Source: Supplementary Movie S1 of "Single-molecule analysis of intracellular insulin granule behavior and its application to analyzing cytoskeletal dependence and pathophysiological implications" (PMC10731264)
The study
The authors attach quantum dots (QDs) to insulin granule membrane proteins, phogrin or ZnT8, fused to HaloTag in living rat insulinoma INS-1 cells, and track single particles inside the cell.

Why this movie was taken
It illustrates the basic labelling and tracking method. QD655 carrying a HaloTag ligand was electroporated into the cells, and EGFP-positive cells were imaged. The single grey channel is QD fluorescence; bright spots are QD signals. The cell outline is not marked. The cell is probably the untreated ZnT8-HaloTag cell of the accompanying figure, but the movie has no descriptive caption, so this is unsure; the images may be Laplacian-of-Gaussian filtered. Spinning-disk confocal, one plane 1-2 µm above the glass, about 30°C, 2.8 mM glucose. Acquired at 33 frames/s for 30 s; the printed clock runs from 0.00 to 29.94 s and the file contains repeated frames. Scale bar 10 µm.

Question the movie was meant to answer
How do individual QD signals behave over time inside the cell, and how do they compare with one another?

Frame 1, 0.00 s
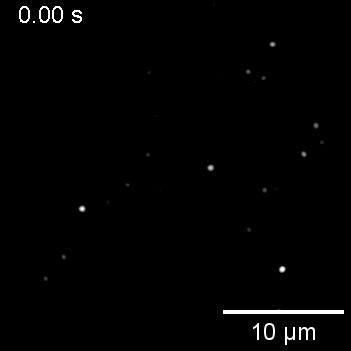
The system is the insulin granule pool of an INS-1 beta-cell line, seen through a sparse sample of tagged membrane proteins. A beta cell packs thousands of dense-core granules, each holding zinc-insulin crystals. ZnT8 loads the zinc and phogrin is another granule membrane protein; HaloTag on either (probably ZnT8 here) gives QDs electroporated into the cytosol a place to bind. From other work, kinesin and dynein carry granules along microtubules, while cortical actin and myosin Va restrain them, move them locally and help them dock. At 2.8 mM glucose, K-ATP channels should be mostly open and exocytosis low, so the movie should mainly probe basal traffic: which granules are tethered, which wander and which are transported.

At the start, the labelled particles are well separated, with roughly fifteen clear spots spread over about 25 µm, so each can be followed individually. The dark space between them is probably full of unlabelled granules. Three spots are much brighter than the rest, which may reflect several QDs on one granule, clustered QDs, or better focus; the faintest may lie partly out of plane. A spot could also be a QD not bound to a granule, and one frame cannot yet show which particles are mobile.

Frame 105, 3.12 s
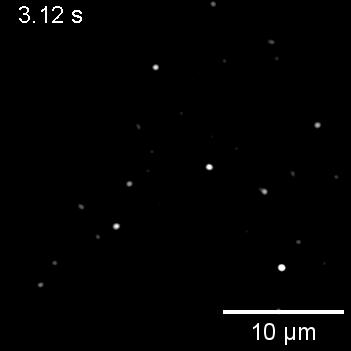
Most labelled particles are held nearly in place, which fits granules trapped in a crowded cytoplasm or, as proposed from other work, in a microtubule mesh (PMC9305484). The central particle, the brightest one below the right flank and one on the far right each end only about 0.15 µm from where they started. A QD diffusing freely in cytosol should spread over micrometres in three seconds, so these are anchored, probably to granules, although trapped or aggregated QDs could look similar.

Transport is already visible at the lower left. The inner of the two particles runs about 1.1 µm outward, almost straight, in the first 0.7 s (about 1.8 µm/s) while the outer one moves about 0.6 µm inward. They come within about 0.7 µm and two signals then separate, so whether they passed or turned back cannot be told. Opposite movements on nearly one line suit motors on one or more microtubules. Another left-hand granule, just inside the bright left one, creeps about 1 µm inward as its signal brightens strongly, and the upper-left particle creeps about 0.6 µm.

Elsewhere brightness changes more than position. The bright left particle dims near its site, probably from QD blinking or motion through the focal plane, so a disappearance here need not mean exocytosis.

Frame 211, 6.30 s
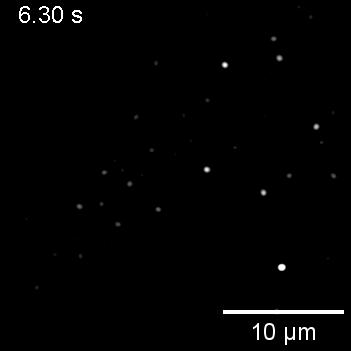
The granule-associated particles keep their differences in mobility while signals switch on and off. The brightest particle below the right flank moves less than 0.1 µm, so it is probably tethered or trapped. It also argues against stage drift, making the central particle's slow creep of about 0.3 µm likely real, perhaps a granule jostling in its actin cage or a cage that itself shifts.

If identity is kept, the outermost lower-left particle goes inward by roughly 0.7 µm, then reverses and moves outward by about 1 µm in 1.6 s, so the traffic in this corner still runs both ways. Alternating kinesin and dynein could produce that, but so could loosely confined diffusion.

Two upper particles brighten sharply near sites where they were faint at 3.12 s, and the central one dims and recovers without leaving its site. That favours QD blinking over arriving or departing granules, although axial motion may contribute.

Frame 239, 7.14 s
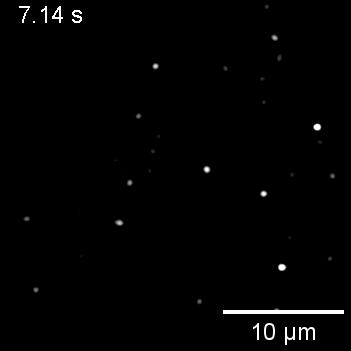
The labelled pool mostly stays caged over this 0.84 s, but one granule at the lower left is carried. The inner particle there moves about 0.8 µm toward the top of the field on a nearly straight path, at close to 1 µm/s, flickering several times and going dark at the end. That pace fits a short motor-driven run, though its dimness makes identity less than certain.

The brightest particle and the central one end within about 0.05 µm of where they were, so the central particle's earlier creep has paused. This suggests intermittent jostling rather than steady transport. Two upper particles, about 6 µm apart, each shift roughly 0.3 µm toward the middle of the labelled field. The immobile brightest particle argues against stage drift, so a local cytoskeletal shift could carry both, though chance is possible with only two. The outermost lower-left particle edges outward about 0.2 µm, slower than its previous excursion.

An upper-right particle nearly goes dark, then reappears within about 0.1 µm of its site, strong support for QD blinking on a held granule. Several left-hand signals also fade at the end. Since blinking can explain this, I would not call it exocytosis.

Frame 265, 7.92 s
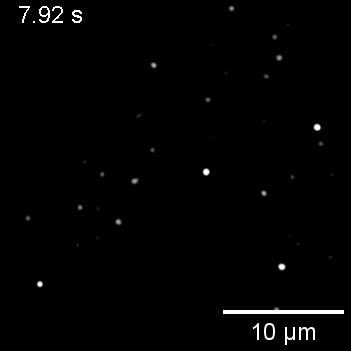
A second lower-left granule now seems to move by transport rather than jostling. The lower particle of the lower-left pair travels about 0.55 µm inward on a fairly steady course, at roughly 0.5 µm/s and then nearer 1 µm/s. The later speed fits kinesin or dynein on a microtubule, though the track gives no microtubule polarity to say which. It also brightens, perhaps by moving into focus or from QD blinking.

Another left-hand particle waits, then shifts about 0.3 µm the same way in the final quarter-second. Nearby particles barely move, so drift is unlikely; a short motor-driven step or a caged granule slipping free could explain it.

The brightest particle stays put, and the central one resumes its creep by about 0.2 µm. Another signal on the left switches on and stays near one site, more like QD blinking on a held granule than a new arrival.

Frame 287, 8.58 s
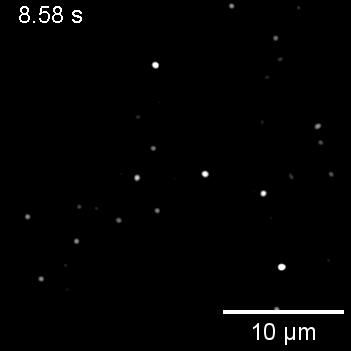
The transported granule now shows stop-and-go motion. The lower particle of the lower-left pair barely moves for about 0.35 s, nearly going dark midway, then advances about 0.4 µm farther inward at roughly 1 µm/s. A motor pausing at an obstacle and re-engaging would do this, though a granule slipping free of its cage could too. The left-hand particle that stepped earlier now creeps another 0.3 µm, slower than its step.

The brightest particle stays fixed and the central one creeps about 0.2 µm, yet several left-hand particles shift roughly 0.1 µm together, and three upper-right neighbours shift similarly in a different direction. That hints at local cytoskeletal deformation carrying whole clusters, but the shifts are close to localization error.

A signal in the lower middle comes on and holds its site for 0.3 s, while one upper particle fades and briefly returns where it was, both better explained by QD blinking than by granule arrival or exocytosis.

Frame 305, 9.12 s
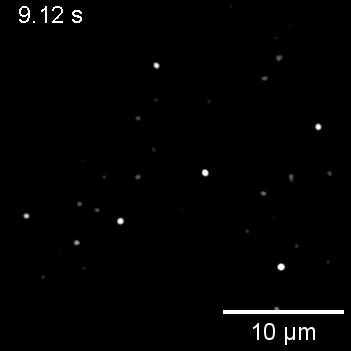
The transported granule's run appears to have lost speed. If I have kept its identity, the lower particle of the lower-left pair hardly advances for about 0.3 s, then creeps roughly 0.25 µm farther inward while dimming. A stalled or detached motor would do this, but so would local crowding. An upper-right particle shifts a similar distance, while the brightest stays within 0.05 µm and the central one creeps only 0.1 µm, so confinement again dominates.

Switching is faster than movement. The particle right of the central one dims, brightens and dims again without leaving its site, which fits QD blinking on a held granule. The lower-middle signal fades in place within 0.3 s. The QDs enter through the cytosol and should label the granule's cytosolic face, so fusion would probably leave them on the plasma membrane rather than release them. Fading is therefore poor evidence of exocytosis. Other faint signals are too brief to track and could be unbound QDs.

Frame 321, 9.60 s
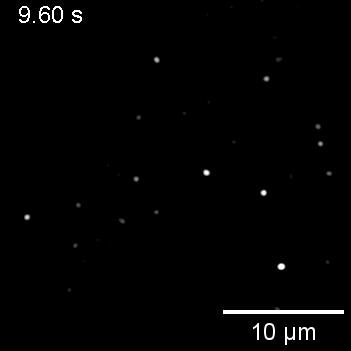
A labelled granule near the top of the field makes a short directed shift: the bright upper-left particle moves only slightly at first, then about 0.4 µm outward on a nearly straight path in roughly 0.36 s. That speed, just over 1 µm/s, fits a short motor-driven run on a microtubule, although a granule sliding free of its cage could cover this distance too. The brightest particle stays within 0.05 µm and the central one shifts only 0.1 µm, so drift does not explain it.

Two left-hand particles each creep about 0.25 µm, both down and outward, perhaps with shared cytoskeletal deformation.

On the far right, a signal about 1.4 µm from a bright neighbour is dark until 9.30 s, then relights at the site it held before. It is therefore a QD leaving its dark state on a held granule, not an arrival and not something split from its neighbour. A signal left of and below the central particle likewise returns to its earlier site, while the bright left one dims nearly in place.

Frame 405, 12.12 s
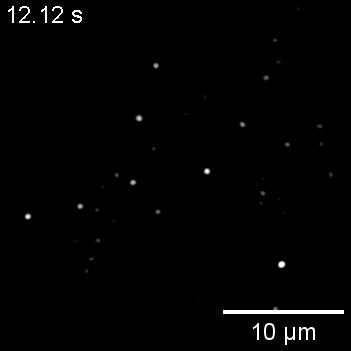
One faint granule-sized particle near the upper edge of the field now gives the best case for sustained transport. If I have kept its identity, it travels about 1.5 µm inward on a nearly straight course between 9.6 and 11.7 s, at roughly 0.7 µm/s, then is lost by 12.12 s, probably through blinking or loss of focus. Kinesin or dynein on a microtubule would explain this better than a granule rattling in an actin cage.

The upper-left particle instead creeps about 0.5 µm back inward at a steady 0.25 µm/s, ending where it stood before its outward shift. That shift now looks like one leg of an excursion, perhaps motor reversal or recoil of an elastic tether.

The central and brightest particles shift only 0.1-0.2 µm. Several faint lower-left signals disappear and return at fixed sites, consistent with blinking QDs on held granules, although one of them creeps about 0.9 µm inward. A newly visible particle above and right of centre holds for 0.4 s, then shifts 0.3 µm.

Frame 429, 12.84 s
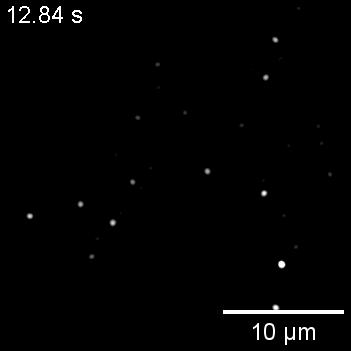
The labelled granules are almost all confined over this 0.72 s, and I see no new directed run. The brightest and central particles end within about 0.05 µm of their starting sites, so the central one's creep has paused again. The faint particle I took to be transported does not reappear convincingly, leaving its fate unknown.

Three lower-left particles each end about 0.2 µm farther up, while the far-left one shifts a similar distance inward and a nearby one barely moves. Weak local cytoskeletal deformation could link them, but independent jostling is possible.

The left-hand particle below the upper-left one dims and briefly stretches sideways, then looks round again. A motor could not smear it that far in a 30 ms exposure, so it may carry two alternately blinking QDs, on one granule or close neighbours, although noise can distort dim spots.

A faint lower-left signal brightens at its site as another nearby fades in place, again favouring QD switching over arrival or exocytosis.

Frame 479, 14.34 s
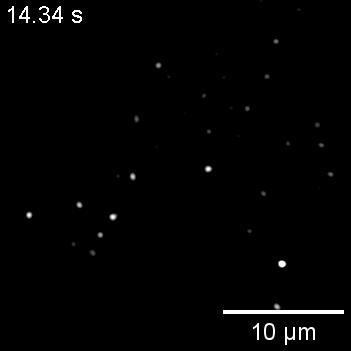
One labelled granule, above and right of centre, makes a clear outward run. It holds its site until 13.26 s, then covers about 1.0 µm toward the top of the field by 13.80 s, near 1.9 µm/s, pauses for about 0.3 s and advances another 0.4 µm. Two dark gaps of about 0.2 s interrupt the track, but intermediate positions lie on one line, so a motor on a microtubule fits better than two emitters switching.

Several neighbouring granules in the lower-left group meanwhile creep toward the top of the field, two by about 0.45 µm and two by roughly 0.3-0.4 µm, gradually rather than in one jump. Two others farther left move only about 0.1 µm and the brightest stays fixed, so whole-field drift is unlikely. At about 0.3 µm/s this is slower than the runs, more like a deforming actin or microtubule network, though separate slow transport along aligned tracks is possible. The central particle creeps 0.2 µm in a similar direction.

The particle below the upper-left one briefly elongates again, but along a different axis. That weakens my suggestion of two QDs in a fixed arrangement; noise on a dim spot or two nearby moving QDs are alternatives.

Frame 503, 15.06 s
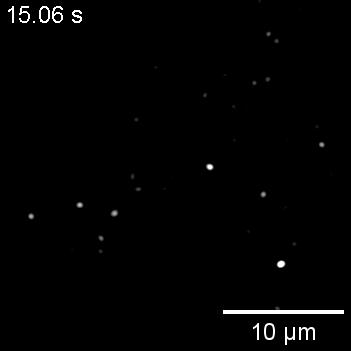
The labelled granules remain mostly caged, but the shared creep in the lower-left group has broken up. One bright member moves about 0.3 µm farther toward the top of the field while its nearest neighbour reverses by about 0.25 µm, a third barely shifts, and the far-left one creeps 0.2 µm inward. This weakens my idea of one cytoskeletal patch carrying them all; separate jostling, or a network deforming unevenly, now fits better. The brightest particle stays within about 0.1 µm and the central one creeps 0.2 µm.

The bright particle left of the central one dims and briefly looks two-lobed, then a separate faint signal appears about 1.2 µm away. If that were one lobe leaving, it would need roughly 7 µm/s, too fast for kinesin or dynein, so a nearby QD switching on, or an unbound one, is likelier than granule splitting or transport.

Between that particle and the central one, a signal holds its site for about 0.5 s and then vanishes, again fitting QD blinking on a held granule.

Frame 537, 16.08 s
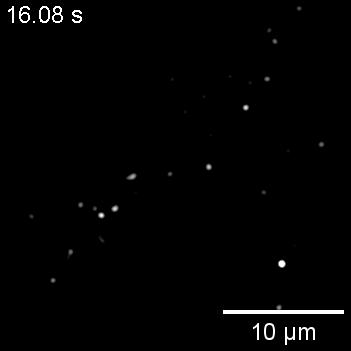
Two lower-left granules now run outward while the rest of the pool stays confined. Beside the brighter lower-left particle, a faint signal seen from 15.30 s travels about 1.25 µm away from it by 16.08 s, near 1.6 µm/s on an almost straight path, brightening sharply. A second signal lights beside it, but both are lit together and the second keeps its site, so this is a moving granule and not one QD replacing another. Farther out, another particle goes about 0.85 µm outward in the same 0.8 s. Both paces fit microtubule motors.

The brighter lower-left particle creeps about 0.4 µm the opposite way, toward the top of the field, while its two neighbours farther left, the brightest and the central particle shift only 0.1 µm or less. That further weakens the idea of one shared cytoskeletal patch and favours slow transport or a loosening cage around this granule alone.

The bright particle left of the central one, which looked two-lobed before, now elongates repeatedly along a similar axis. Its extra length, about 0.4 µm, suits two QDs on adjacent granules better than one. An upper-right signal brightens while holding its site, again fitting QD blinking on a held granule.

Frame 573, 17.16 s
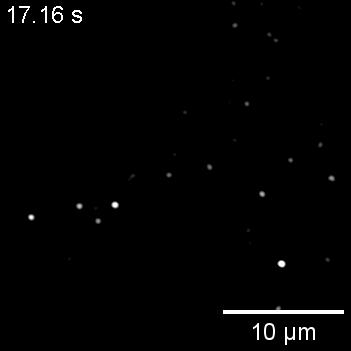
The granule pool stays largely confined, with a few particles still being carried. A faint upper granule is first traceable from about 16.4 s, then moves roughly 0.75 µm outward in 0.7 s. That near 1 µm/s pace fits a short motor-driven run if its identity is kept. On the right, another shifts 0.7-0.8 µm in stages. The faster lower-left runner slows, covers about 0.5 µm more by 16.4 s and then holds its new site, as a granule would when its motor detaches or it meets a tether. The outermost lower-left runner goes about 0.65 µm farther outward and also slows. The brightest and central particles stay within 0.1 µm.

The brighter lower-left granule advances about 0.25 µm while brightening, then stalls, as if it had reached a tether or lost its motor.

The elongated particle left of the central one now partly resolves into two unequal spots about 0.5-0.7 µm apart, whose relative brightness changes. This strengthens the idea of two blinking QDs on neighbouring granules.

The far-left and a right-hand signal brighten almost in place, again fitting QD blinking.

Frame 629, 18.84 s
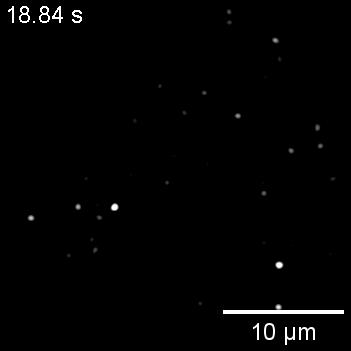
The granule above and right of centre, which had run outward earlier and then held, now runs back inward, so one granule is carried in both directions. It blinks off and on at its site around 17.8 s, sets off near 17.94 s and covers about 1.55 µm by 18.84 s, roughly 1.7 µm/s, staying visible throughout except for one very dim frame. It retraces much of its outward path, then veers to the side, as if it reversed on one microtubule and switched to another; opposing kinesin and dynein would do this.

The right-hand particle below it goes toward the top of the field by about 0.9 µm, mostly across a 0.36 s dark gap, so that step is less secure.

The brighter lower-left particle creeps 0.25 µm farther, then returns by about 0.4 µm. This corrects my picture of slow transport ending in a stall: an elastic tether or loose cage now fits better. It also elongates before the return, so a second blinking QD could produce part of the shift.

The particle elongated at 17.16 s brightens, turns round and later fades, while a faint companion appears twice nearby, supporting neighbouring granules.

The central particle brightens, then nearly vanishes within 0.24 s, again fitting blinking. Even the brightest particle shifts about 0.2 µm, so confinement is not absolute.

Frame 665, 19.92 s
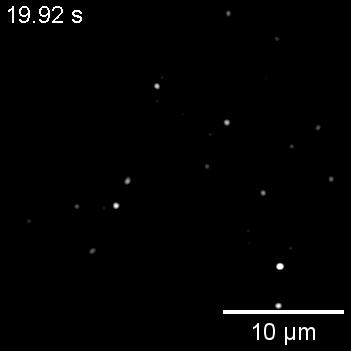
The granule that turned inward now goes on past the upper middle of the field, giving the most securely tracked run so far. It pauses for about 0.2 s, then moves about 1.05 µm farther inward along a nearly straight path by 19.92 s, staying visible although its brightness fluctuates. It starts at roughly 0.8 µm/s, covers nearly 0.4 µm in one 0.18 s step (about 2 µm/s), then slows to below 1 µm/s. A motor on a microtubule, repeatedly slowed by crowding or tethers, fits this better than rattling in a cage, and its total inward path since 17.94 s is about 2.5 µm.

Nearby particles do not share the motion. The brightest and the bright left one each shift only about 0.15 µm, and the far-left one creeps about 0.3 µm. At the lower left, one faint particle moves about 0.9 µm toward the top of the field, while another begins to go outward, about 0.4 µm from 19.32 s.

A signal near the middle flares, fades and flares again within about 0.15 µm, fitting QD blinking on a held granule. The original upper-left particle has not been found since about 15.4 s; a different one, some 1.7 µm inward of it, brightens almost in place. A signal just above the bright left one also switches on and off and ends elongated, perhaps two nearby QDs.

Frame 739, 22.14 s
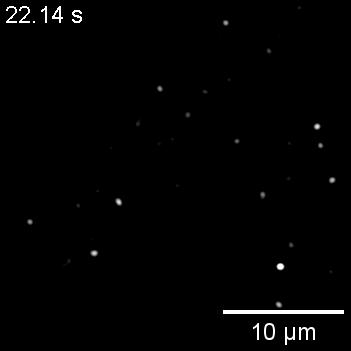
One labelled granule makes a long, steady outward run through the lower-left group. It covers about 1.9 µm between 19.92 and 22.08 s on a nearly straight path, at close to 0.9 µm/s, flickering but never dark for more than about 0.2 s. Neighbours there shift only 0.2-0.3 µm, so a motor on a microtubule explains it better than cage release or a moving cytoskeletal patch.

The topmost particle advances more slowly, about 0.8 µm inward over 2.2 s at roughly 0.35 µm/s, while the brightest stays fixed. That pace could be motor transport slowed by crowding, or cytoskeleton carrying the granule along.

An upper-right particle seems to jump 1.2 µm inward, but a second signal lights up about 1 µm away while the first still holds its site, and only then does the first disappear. These are two emitters switching, not transport.

The central signal, present since the start, dims without leaving its site and is not found after about 21.7 s. QD darkening or loss of focus could explain this as well as departure, and exocytosis cannot be inferred.

The bright left particle creeps 0.25 µm, then shifts another 0.25 µm as it dims, partly returns and looks elongated. Two QDs on one granule or on close neighbours could explain this, although real jostling is possible.

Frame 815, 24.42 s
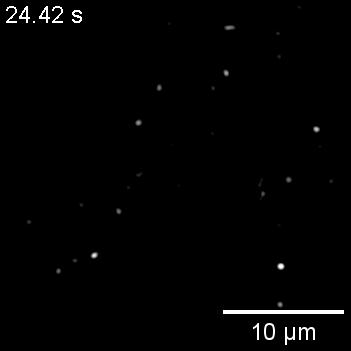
Two labelled granules that looked like one now separate, the strongest support yet for the bright left particle carrying QDs on neighbouring granules. It first shows a tail, then a distinct companion by 23.28 s, about 0.9 µm away, widening to about 1.3 µm at 24.00 s. The brighter member creeps about 0.8 µm toward the bottom of the field over the whole interval, at roughly 0.35 µm/s. The companion barely moves until about 23.8 s, then goes the opposite way, about 0.8 µm by 24.36 s. It is visible at successive points along this path, so its identity is fairly secure, and its 1.6 µm/s suits a motor.

The outward runner of the lower-left group has probably paused: a particle at the end of its path holds its site from 22.6 to 23.5 s, then moves about 0.6 µm farther outward by 24.42 s.

The topmost granule slows to about 0.2 µm/s, then stretches to nearly 0.9 µm across its path. Motor-driven blur in one exposure could not do this, so a second QD has probably lit beside it.

The brightest particle stays fixed. A left-hand signal vanishes and returns at its site, again consistent with blinking on a held granule.

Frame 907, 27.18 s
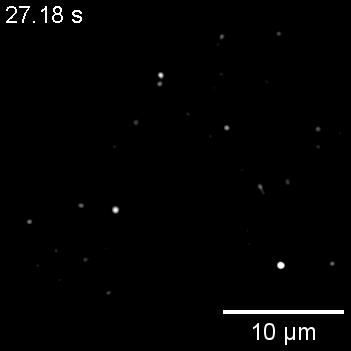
Labelled granules make three runs here, against a mostly held background. The lower-left runner resumes and goes about 2.0 µm outward between 24.42 and 26.9 s at roughly 0.8 µm/s, straight and almost continuously visible. With its earlier stretch, and if identity is kept across the pause, it has gone about 5.3 µm since 19.32 s, which only repeated motor engagement on a microtubule explains well.

The companion that separated from the bright left particle relights at 24.60 s and continues in line at about 2 µm/s, for 1.2 µm or so beyond its 24.36 s position, until it is lost near 24.96 s.

A lower-right granule first shifts about 0.4 µm toward the bottom of the field, then reverses and travels about 1.1 µm toward the top, at roughly 0.7 µm/s. Motor reversal fits this better than cage release. The brightest particle meanwhile shifts only about 0.1 µm.

The topmost granule's elongated signal becomes one round spot, supporting a second QD that went dark. The survivor still creeps at about 0.3 µm/s.

At the upper left, a second emitter lights 1 µm from the first; they then approach to 0.7 µm. That gap exceeds one granule, so two granules probably move independently or in a deforming network.

The inner right particle's apparent 0.6 µm shift is better read as a nearby companion brightening.

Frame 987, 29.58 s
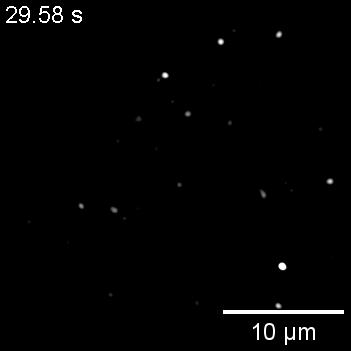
The labelled granule pool finishes mostly held, with local creep and one new run. A faint left-hand granule near the lower-left group travels about 1.5 µm inward between 27.18 and 29.1 s, averaging 0.8 µm/s with brief dark gaps, then stops and slips slightly back. A motor that stalls or detaches under load would do this, though the dark gaps leave some doubt about identity.

At the upper left, two emitters turn about each other by roughly 50°, yet stay 0.5-0.7 µm apart. My earlier reading of independent movement now looks less likely: two granules tethered together or sharing one cytoskeletal patch fit better, or one elongated organelle.

The inner right particle alternates between its old and new sites, sometimes lighting both, which supports two switching QDs. Above it and to the left, a signal goes dark and returns within 0.05 µm, so its granule is held.

The topmost granule keeps creeping, now at about 0.2 µm/s, while the brightest shifts only about 0.15 µm. The lower-right runner reappears faintly about 0.5 µm farther along by 27.96 s, then seems to stop, perhaps from motor detachment or crowding. Signals that light on the right and below the brightest stay near their sites, so they need not be arrivals.

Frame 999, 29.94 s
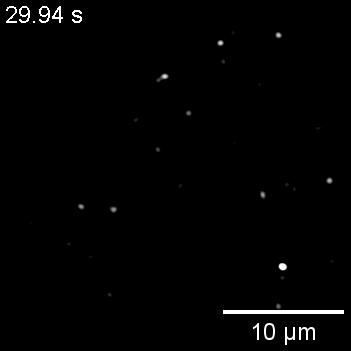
The labelled granules remain held in this last 0.36 s, and nearly all the change is QD switching. The brightest particle and the far-right one end within 0.1 µm of their sites, and the traceable upper and lower-left ones within about 0.1 µm. I see no new run.

The fainter upper-left emitter goes dark and returns at its site, still about 0.6 µm from its partner. Their turning has paused, which fits two tethered granules or one elongated organelle. An upper-middle signal vanishes and relights in place within about 0.1 s, while the inner right particle flips between round and two-lobed, again suggesting two QDs. Two faint signals below the upper-middle one lie about 1.9 µm apart yet alternate within 0.06 s, too fast for any motor, so they are separate emitters.

Across the movie, most particles are caged, some creep or rattle, and about a dozen runs of roughly 1-2.6 µm appear, mostly at 0.7-2 µm/s, some in opposite directions along similar paths. That mixture probably reflects restraint in a crowded cytoplasm with intermittent motor engagement, though blinking leaves many identities uncertain, and nothing here demonstrates exocytosis.

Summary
INS-1 cells keep dense-core insulin granules in a crowded cytoplasm, where (from other work) actin and a microtubule mesh restrain them and kinesin, probably with dynein, carries them along microtubules (PMC9305484). QDs bound to a HaloTag-fused granule membrane protein, probably ZnT8, sample a few of these granules at low glucose, when little secretion is expected.

Throughout 0-29.94 s most labelled particles stayed held. The brightest remained within about 0.55 µm; the central one wandered within about 1 µm until its signal was lost near 21.7 s. Others crept or made excursions that reversed, such as the upper-left particle between 9.12 and 12.12 s. About a dozen nearly straight runs stood out: about 1.1 µm at 0-0.7 s, 1.5 µm at 9.6-11.7 s, 1.7 µm at 15.3-16.5 s, 2.6 µm at 17.9-19.9 s, 2.1 µm at 23.5-25.0 s and 2.0 µm at 24.4-26.9 s, at roughly 0.7-2 µm/s. These fit intermittent motor engagement, though the shortest could be cage release or chance. One granule went about 1.5 µm outward from 13.26 s, held, then came back inward from 17.94 s. Signals often faded and returned at the same site, which fits QD blinking on held granules. No exocytosis was demonstrated.

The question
Largely yes. Individual QD signals behave differently from one another: most are confined, with displacement growing more slowly than in free diffusion, some creep or rattle, and some run, pause and even reverse. This resembles INS-1 granules in other work at low glucose, where most were diffusive-like, 9% stationary and 12% directed at about 1.2 µm/s (PMC4195697); in INS-1E cells at 2.5 mM glucose about 45% were immobile or strongly confined and only 2% directed (PMC12457985). The best-tracked run is at 17.94-19.92 s. Neighbours do not share these movements, so they are not stage drift.

Blinking limits the answer. Some apparent jumps were two emitters switching (upper right by 22.14 s, upper middle by 29.94 s), and several identities rest on dark gaps. The movie cannot show which motor acts, whether each QD is on a granule, or how common each behaviour is. That needs linked tracks from many cells.

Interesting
1. The lower-left corner behaves like a transport corridor. One granule goes about 5.3 µm outward between 19.32 and 26.9 s with a pause near 23 s, and others run there both outward and inward (0-2, 7-9, 15-17, 27-29 s). A microtubule bundle of mixed polarity, or opposing motors on shared microtubules, could explain it. I am confident of the separate runs, moderately so of the joined one. Imaging labelled microtubules alongside, then adding nocodazole, would test it.

2. Two upper-left emitters turn about each other by 29.58 s while staying 0.5-0.7 µm apart. They could be tethered granules or one elongated organelle, such as a granule-lysosome fusion product. Confidence is moderate for the pairing, low for its nature. Two-colour QDs with a lysosome marker or correlative electron microscopy would test it.

3. The brightest particle never goes dark and stays nearly fixed, while most others blink. It may carry many QDs, or be an aggregate left by electroporation and not a granule. Confidence is low. Counting intensity steps in unsaturated data, a second granule marker, and QDs lacking ligand as a control would help.

